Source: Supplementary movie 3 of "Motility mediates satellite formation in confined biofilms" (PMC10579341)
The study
The authors embed single E. coli cells in semi-dense agarose, let each grow into a three-dimensional colony, and ask how cell surface structures, motility and gel density affect colony shape and expansion. They also use mutants and a lattice growth model.

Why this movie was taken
It is one of five time-lapse movies following growing colonies, to complement end-point confocal snapshots. The bacteria carry a plasmid with IPTG-induced yellow fluorescent protein, so yellow marks the cells; the gel is dark. Single panel, inverted wide-field fluorescence microscope, 20x air objective, 37 °C growth assay. Wide-field was chosen to reduce bleaching and phototoxicity, so out-of-focus light from a thick colony is blurred into the image. One frame every 50 min, 14 frames. No clock or scale bar is visible in the frames supplied, and the age of the colony at the first frame is not given. The strain, medium and agarose concentration are not stated for this movie; probably the parental MG1655 strain in about 0.3% agarose, but this is unsure.

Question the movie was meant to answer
How do the size, outline and immediate surroundings of an embedded colony change over time?

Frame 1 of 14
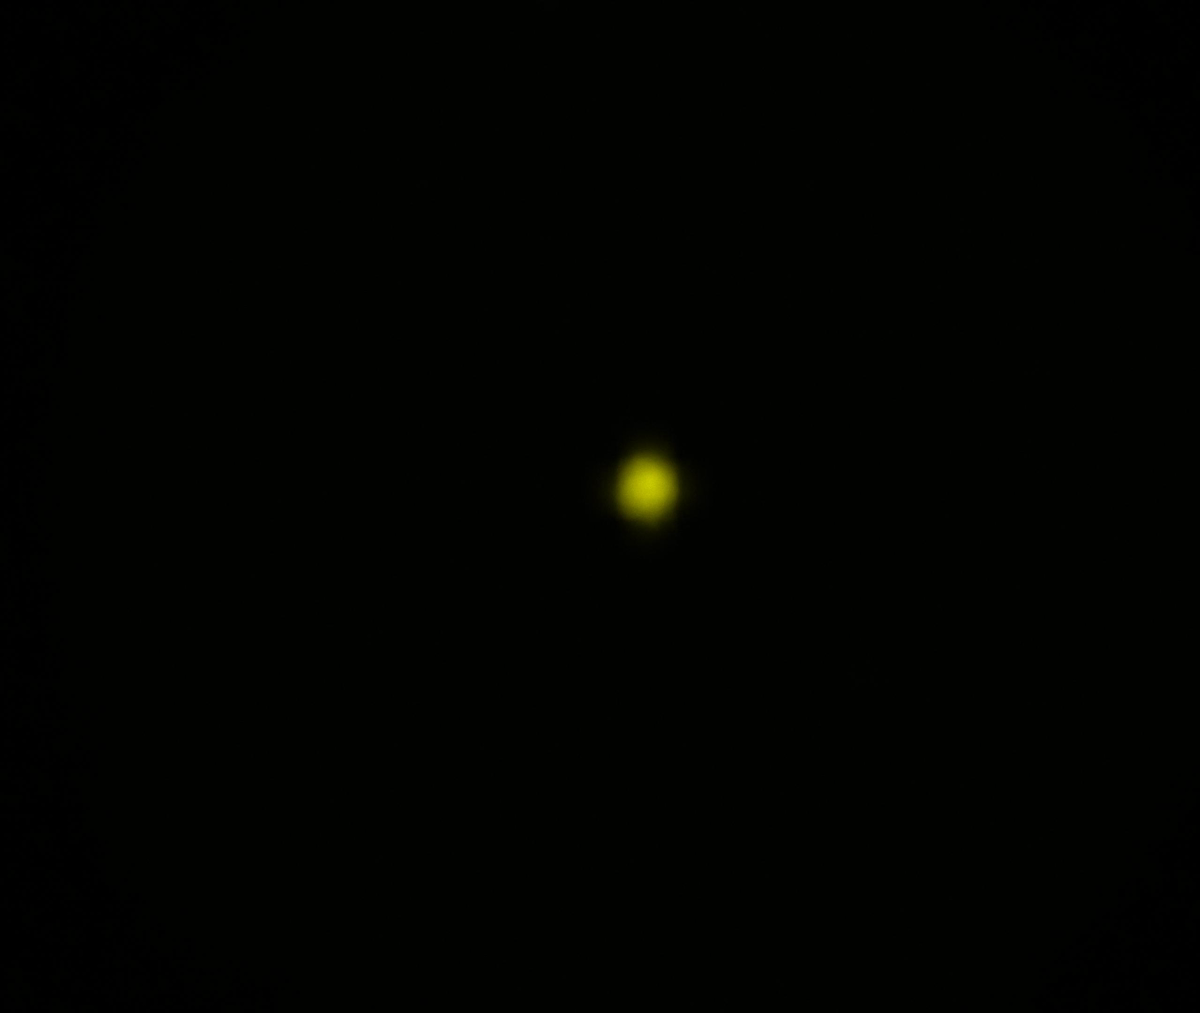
A single E. coli cell trapped in agarose has by now probably founded this whole clone, whose daughters stay together because the gel holds them where they are born. Each rod elongates and divides, so the growing mass must push the polymer network aside, while nutrients and oxygen diffuse in from outside and can become scarce in the core. Other work shows that flagella can carry E. coli through the pores of soft agar, whereas adhesins such as antigen 43 and fimbriae bind neighbours together. Colony form should therefore reflect a balance of growth pressure, gel resistance, cohesion and escape by swimming, which this study probes with mutants and different gel densities.

At the first frame the colony is already a compact, nearly round, multicellular mass, as expected if growth has pushed outward about equally in all directions. YFP reports cells that express the plasmid, and its signal peaks centrally, where the light path crosses the most cells; this need not mean that core cells express more. The surrounding gel shows no distinct satellites or detached cells, though sparse single cells could be too faint to see. The faint halo is probably out-of-focus light, which could also hide small bumps in the outline.

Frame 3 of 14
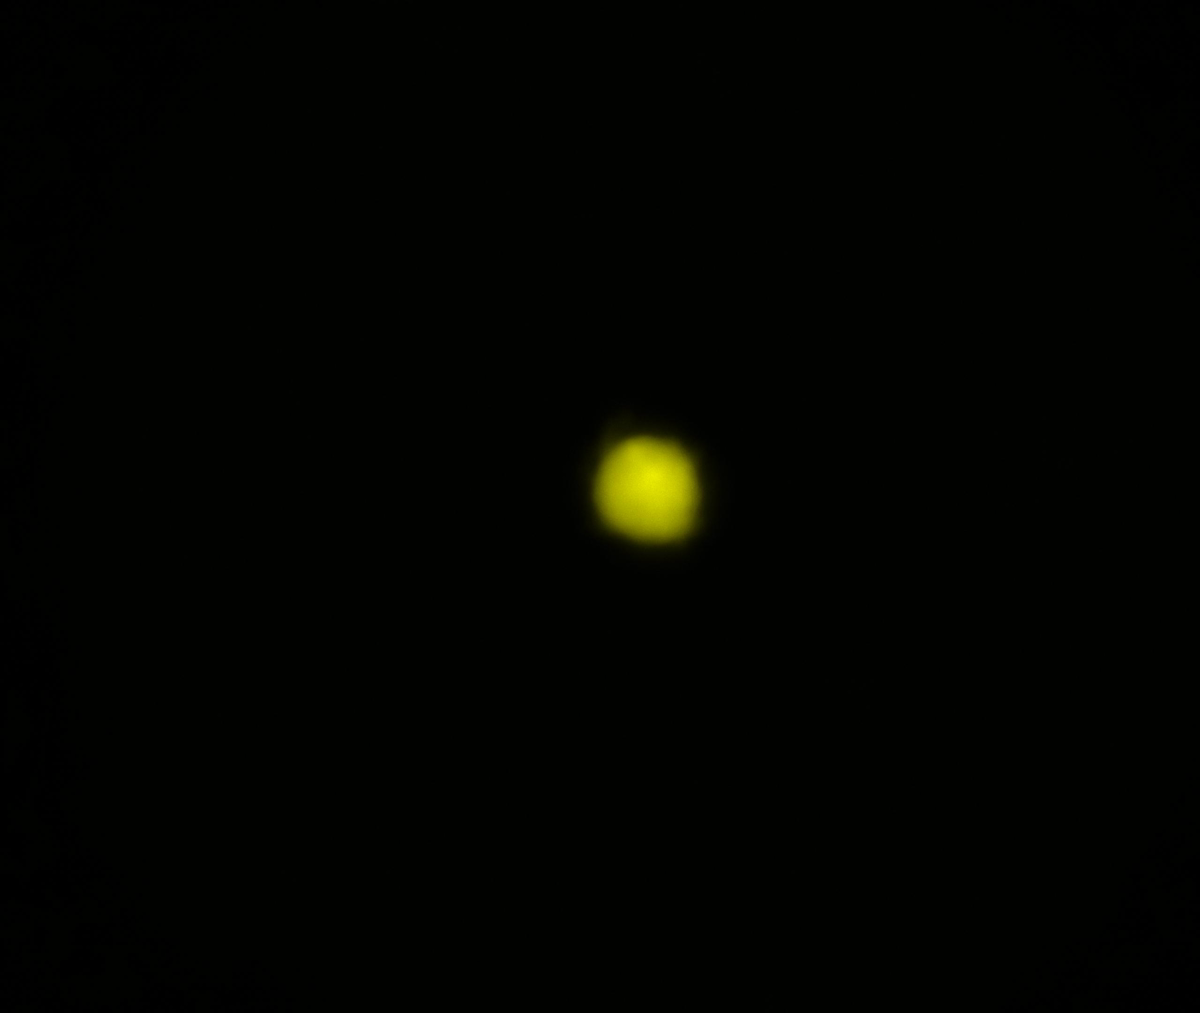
The clone is still growing fast and pushing the gel outward on all sides. Its apparent diameter rises 1.6- to 1.9-fold in 100 min, depending on where the blurred edge is drawn. If the colony is roughly spherical, its volume has grown four- to sevenfold, equivalent to a doubling every 35 to 50 min, so a large share of the clone must still be dividing. The width gained is nearly the same in both 50 min steps, so the relative gain slips slightly. Two steps cannot tell exponential growth of the whole mass from a front that already moves at constant speed, so an early limit by nutrients, oxygen or gel resistance cannot be excluded.

YFP brightens in the first step but not in the second, although a larger colony should stack more cells along the light path. Lower YFP per cell, oxygen-limited YFP maturation, bleaching or a focus shift could each explain this.

The main mass stays nearly round, but a faint one-sided haze appears beside one flank by 50 min and strengthens by 100 min. It could be an out-of-focus bulge or a sparse group of cells entering the gel; its asymmetry argues against uniform blur, but no individual cells are resolved.

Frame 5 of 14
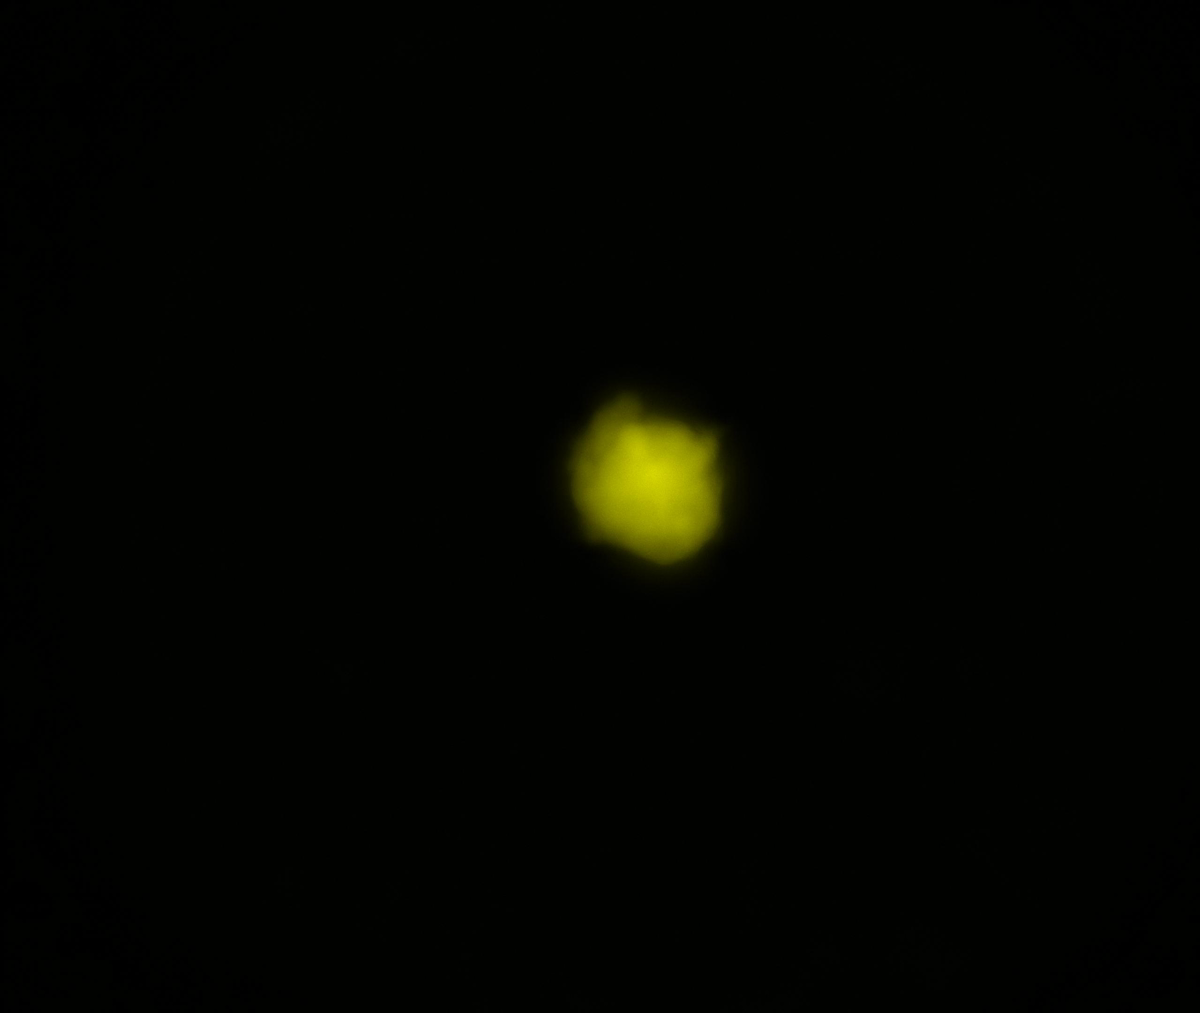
The clone is still expanding, but no longer equally in all directions: the nearly round mass has become lobed. The flank haze seen earlier fills in and stays joined to the colony as a broad shoulder. It could be a growing bulge, partly out of focus, or a small group of cells in the adjacent gel that multiplied and fused with the mass; in companion movies of this study small detached groups appear beside colonies and later join them. Smaller corners emerge elsewhere, including an opposite shoulder, and they persist and sharpen over both steps. Dividing cells are probably pushing collectively into weaker or cracked gel; faster local growth or outward swimming held in check by cell-cell adhesion could also contribute. No detached groups are resolved here.

Apparent width rises about 1.4-fold in 100 min, with no loss of pace in the second step, and the width gained per 50 min matches that of the first 100 min. If depth scales similarly, volume grows roughly 2.5- to 3-fold, doubling in about 65 to 75 min. A front that keeps its speed while relative growth falls suggests that growth is becoming limited to part of the clone, by nutrient or oxygen supply, gel resistance, or both. Central YFP drops by about a tenth in the first step and then holds, despite the larger colony, which is compatible with lower YFP per cell, poor maturation, bleaching or flattening.

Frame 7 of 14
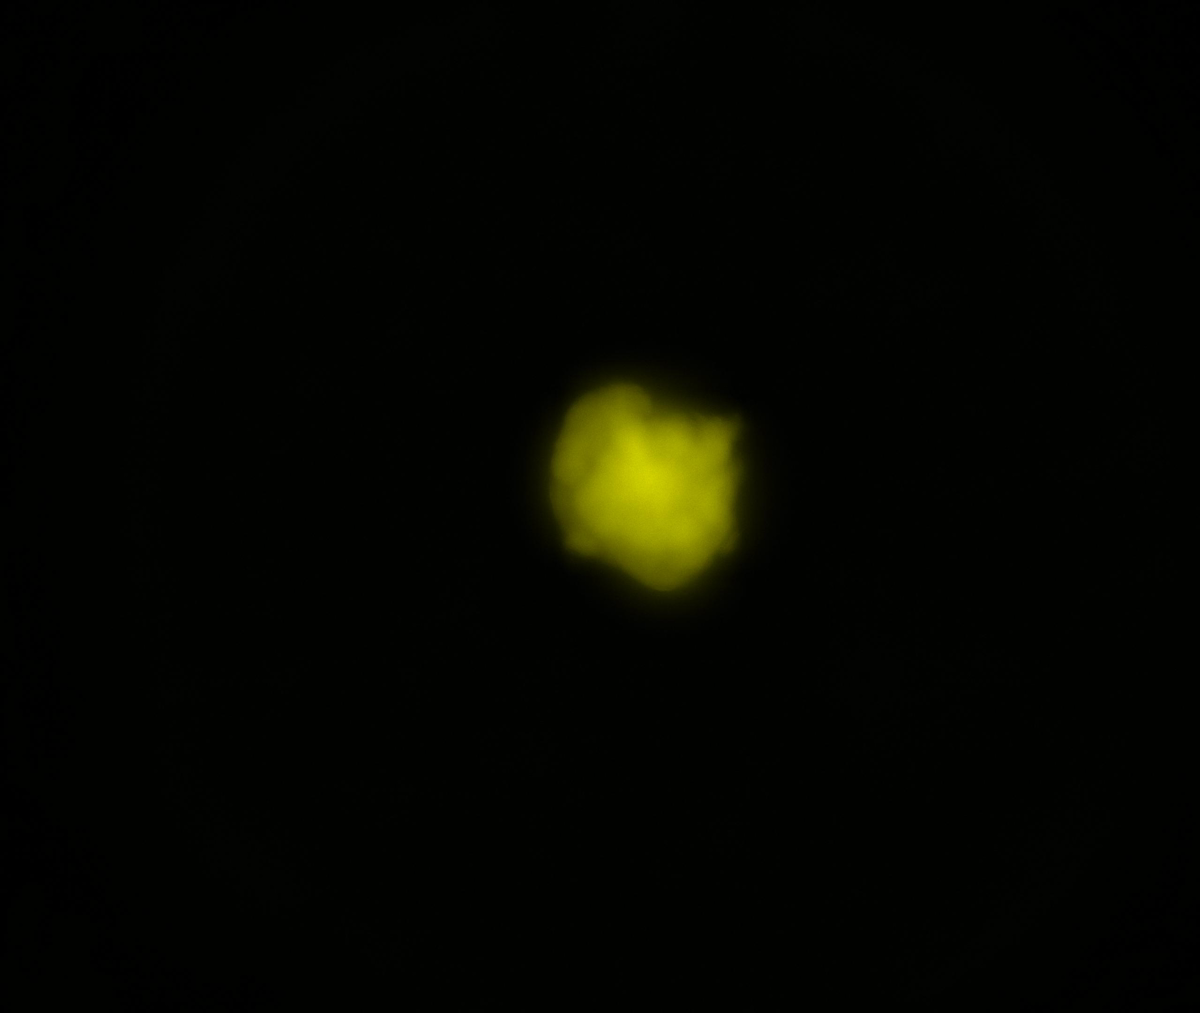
The clone's edge still advances, and the lobes started earlier keep growing in their original directions. Apparent width increases about 1.25-fold in 100 min. If depth follows, volume roughly doubles over the interval, slower than before. Yet the width gained per 50 min is nearly constant, close to that in the preceding interval. A steady front with slowing overall growth fits division increasingly confined to an outer layer with access to nutrients or oxygen, though gel resistance could also slow the whole mass, and growth rate inside the colony is not visible.

The broad shoulder widens and its YFP strengthens, so it is probably thickening with cells. One corner draws out a thin, pointed tip, then its base fills in, as if cells wedge into a gel crack and widen it by dividing; swimming into weakened gel could also contribute. The notch beside the shoulder persists, and no detached cells are resolved, so expansion still looks collective.

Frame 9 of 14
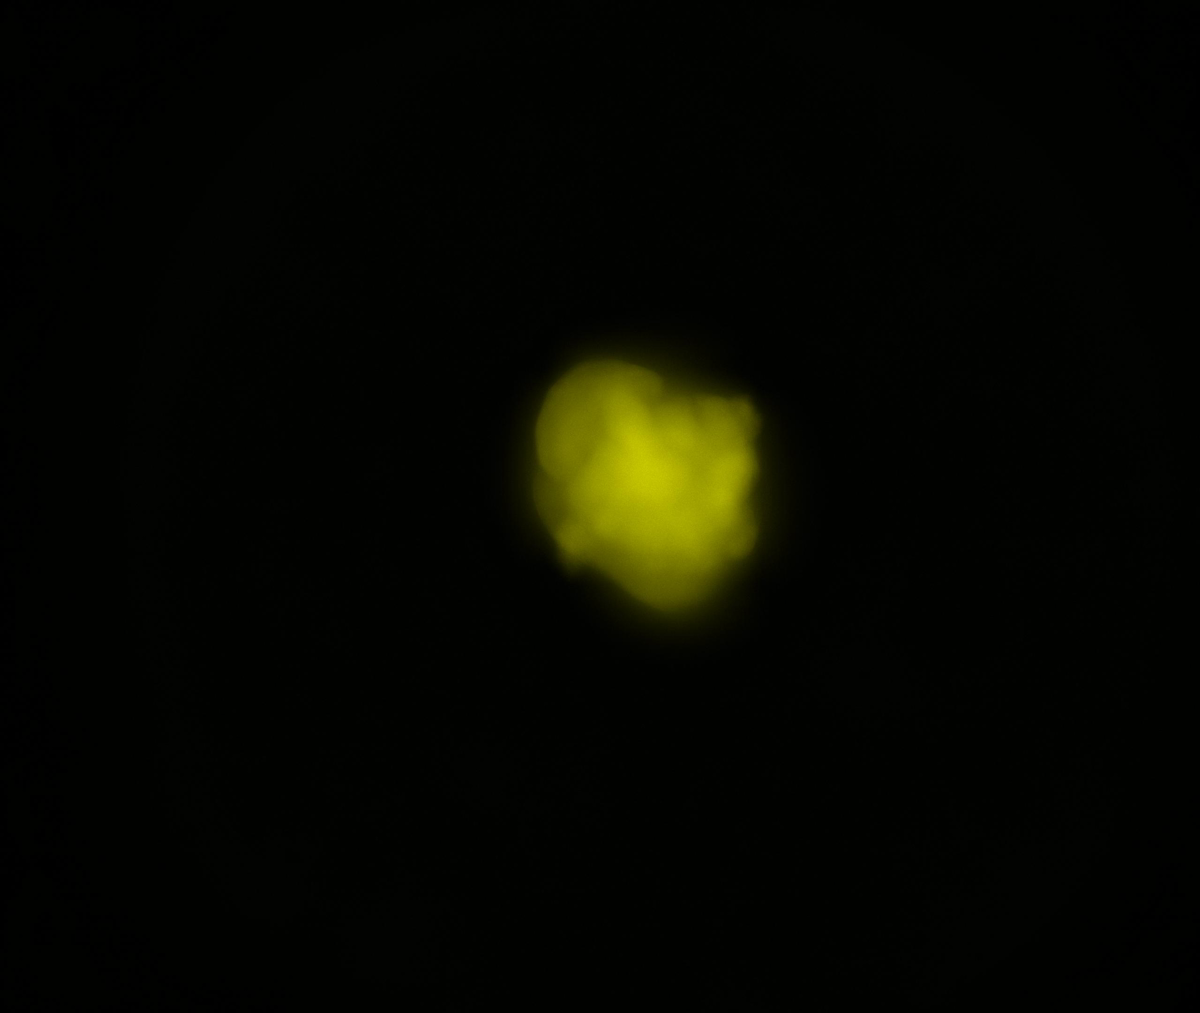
The colony keeps advancing as one cohesive mass. Its width and length grow about 1.2-fold in 100 min, with similar gains in both steps. If depth follows, volume rises about 1.7-fold, doubling in roughly 125 min. The front therefore holds its speed while relative growth slows again, which still fits growth mainly in an outer layer, although internal division is not visible.

The broad shoulder swells into a smooth, rounded lobe that spreads sideways at the notch. Its even YFP is weaker than the core's, suggesting a thinner sheet of cells, possibly spreading along a gel crack. A crack is not required: tumour cell masses in agarose stiffer than themselves flatten into oblate shapes without detectable gel cracking (PMC4114546). A crease separates the lobe from the neighbouring flank lobe, so the two may lie at different depths. The pointed corner broadens and blunts, supporting wedging followed by filling.

YFP strengthens along the flank opposite the shoulder, probably where cells stack more deeply, while the central peak dims slightly. No detached cells are resolved.

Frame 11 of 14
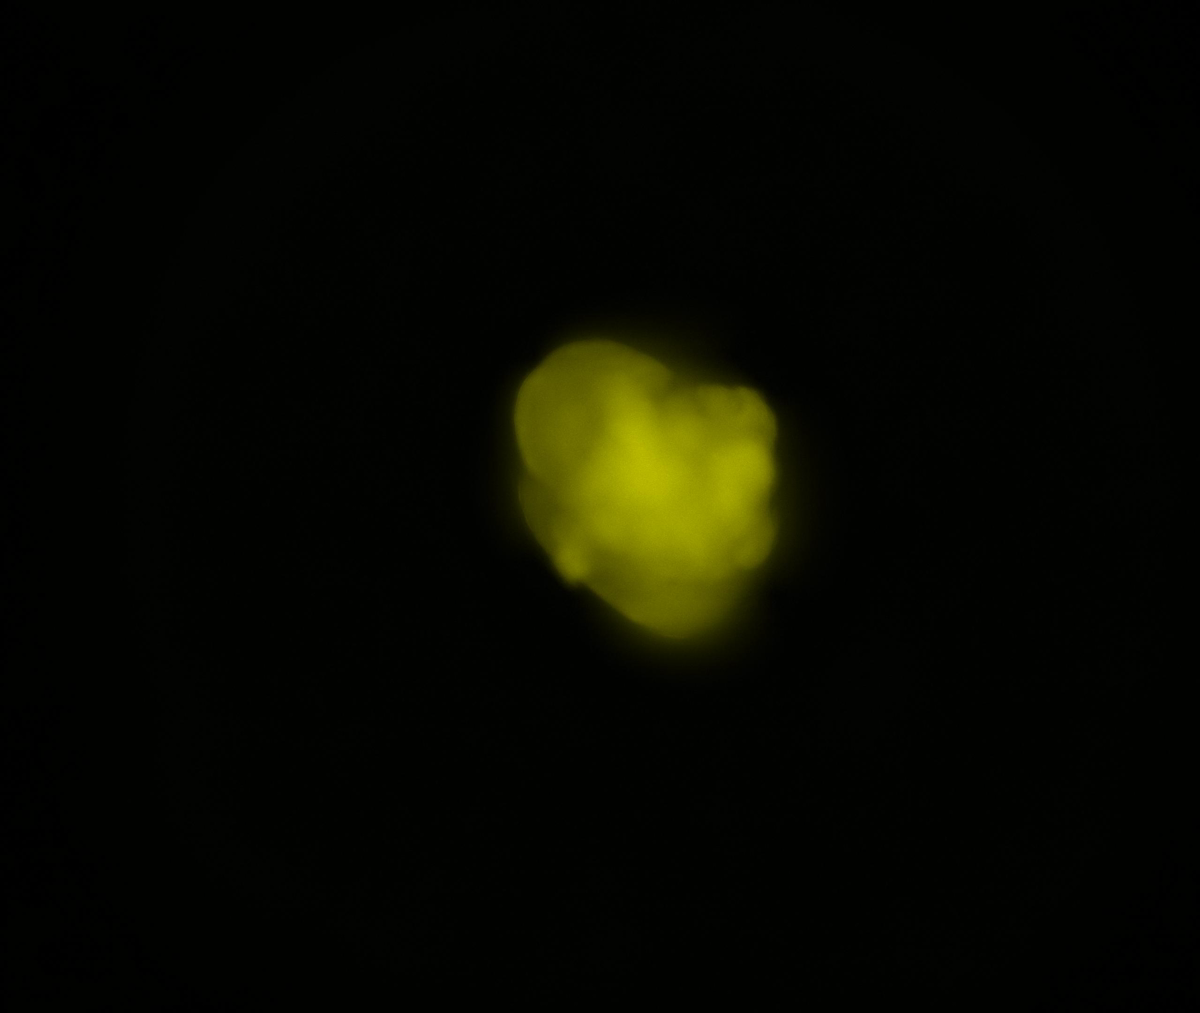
The colony still advances as one mass, with its front moving at nearly the same speed. Width and length increase almost 1.2-fold in 100 min, with similar gains in both steps. If depth follows, volume rises about 1.6-fold, doubling in roughly 145 min, so division probably remains concentrated near the edge.

The broad shoulder lobe and the lobe at the opposite end move outward with smooth, continuous edges and weaker YFP than the core. Both could be thin sheets spreading along separate gel cracks, which would make the colony a set of joined lobes at different angles. The formerly pointed corner swells into a rounded, knobby lobe, again fitting wedging followed by filling. The small spur between the flank and end lobes also moves outward and its YFP strengthens while the rest of the colony dims, so it is probably thickening with cells. It covers only about three quarters of the distance gained by the average front and lags the end lobe, so not every protrusion becomes a leading front.

YFP dims in both the core and the shoulder, mainly in the second step; bleaching or lower YFP per cell could explain this without cell loss. No detached cells are resolved.

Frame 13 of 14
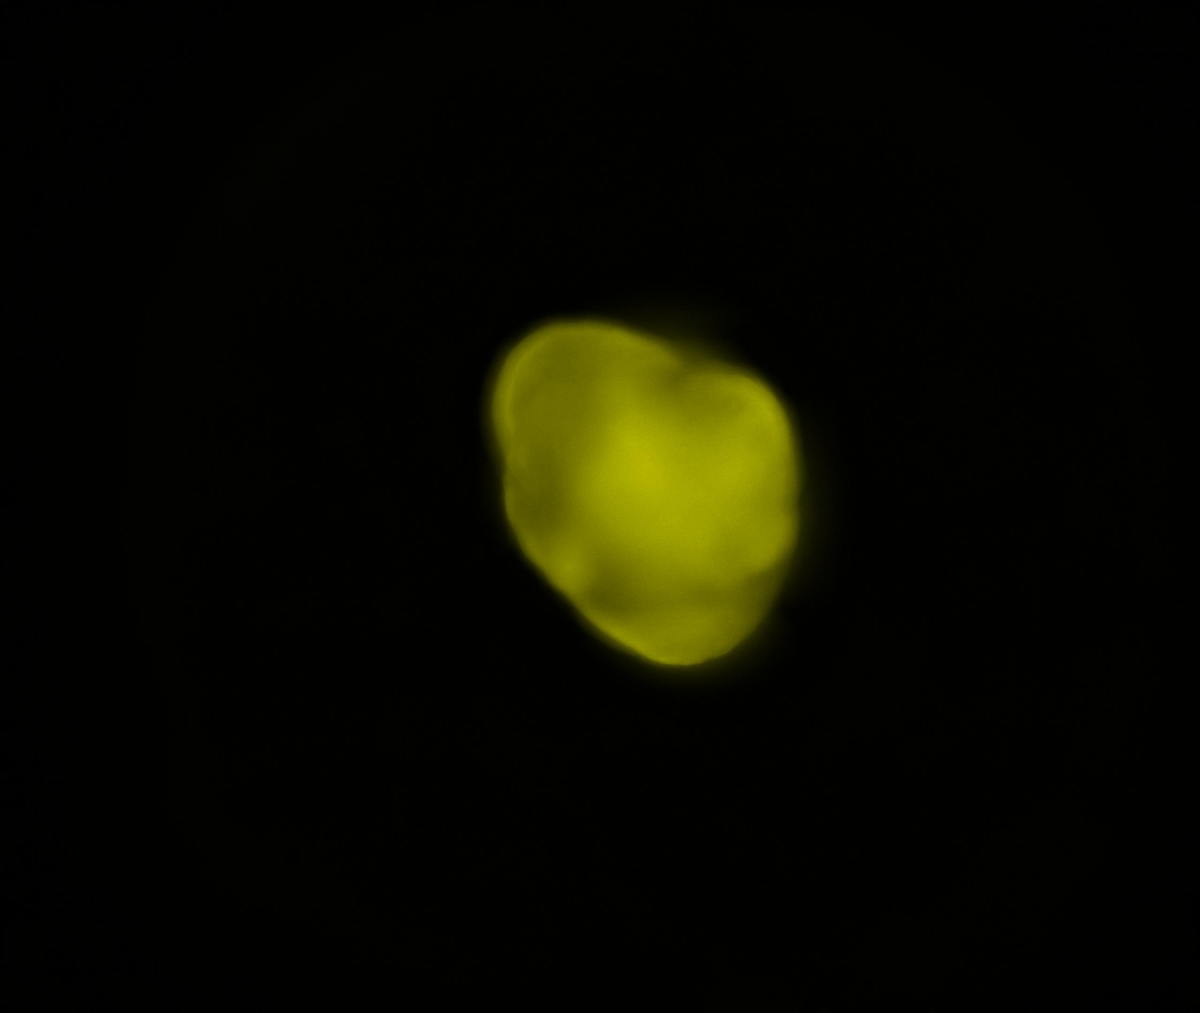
The colony still expands as one mass, but its lobes now merge into a smoother outline, without becoming less elongated. Width and length again grow almost 1.2-fold in 100 min, with similar gains in both steps. If depth follows, volume doubles in roughly 150 min, so the front is steady while relative growth keeps falling. The small spur is absorbed: it still moves outward with the edge in the first step, then stays in place as a bright patch while the edge moves past it. The knobby corner fuses with the adjoining flank, and the notch beside the shoulder becomes shallower, probably because dividing cells fill the gaps between lobes. Other E. coli colonies grown inside soft agar also tend to round up as such valleys fill (PMC10958774).

YFP now forms a brighter rim along the shoulder, corner and end lobes, present by the first step and stronger by the second. Well-oxygenated outer cells may be making and maturing more YFP, which would fit an active growth layer. Thickened or curved lobe edges, or a focus change, could also produce it; the shoulder's blurred double edge suggests layers at different depths. The lobes' brightening argues against bleaching alone explaining the earlier dimming. No detached cells are resolved.

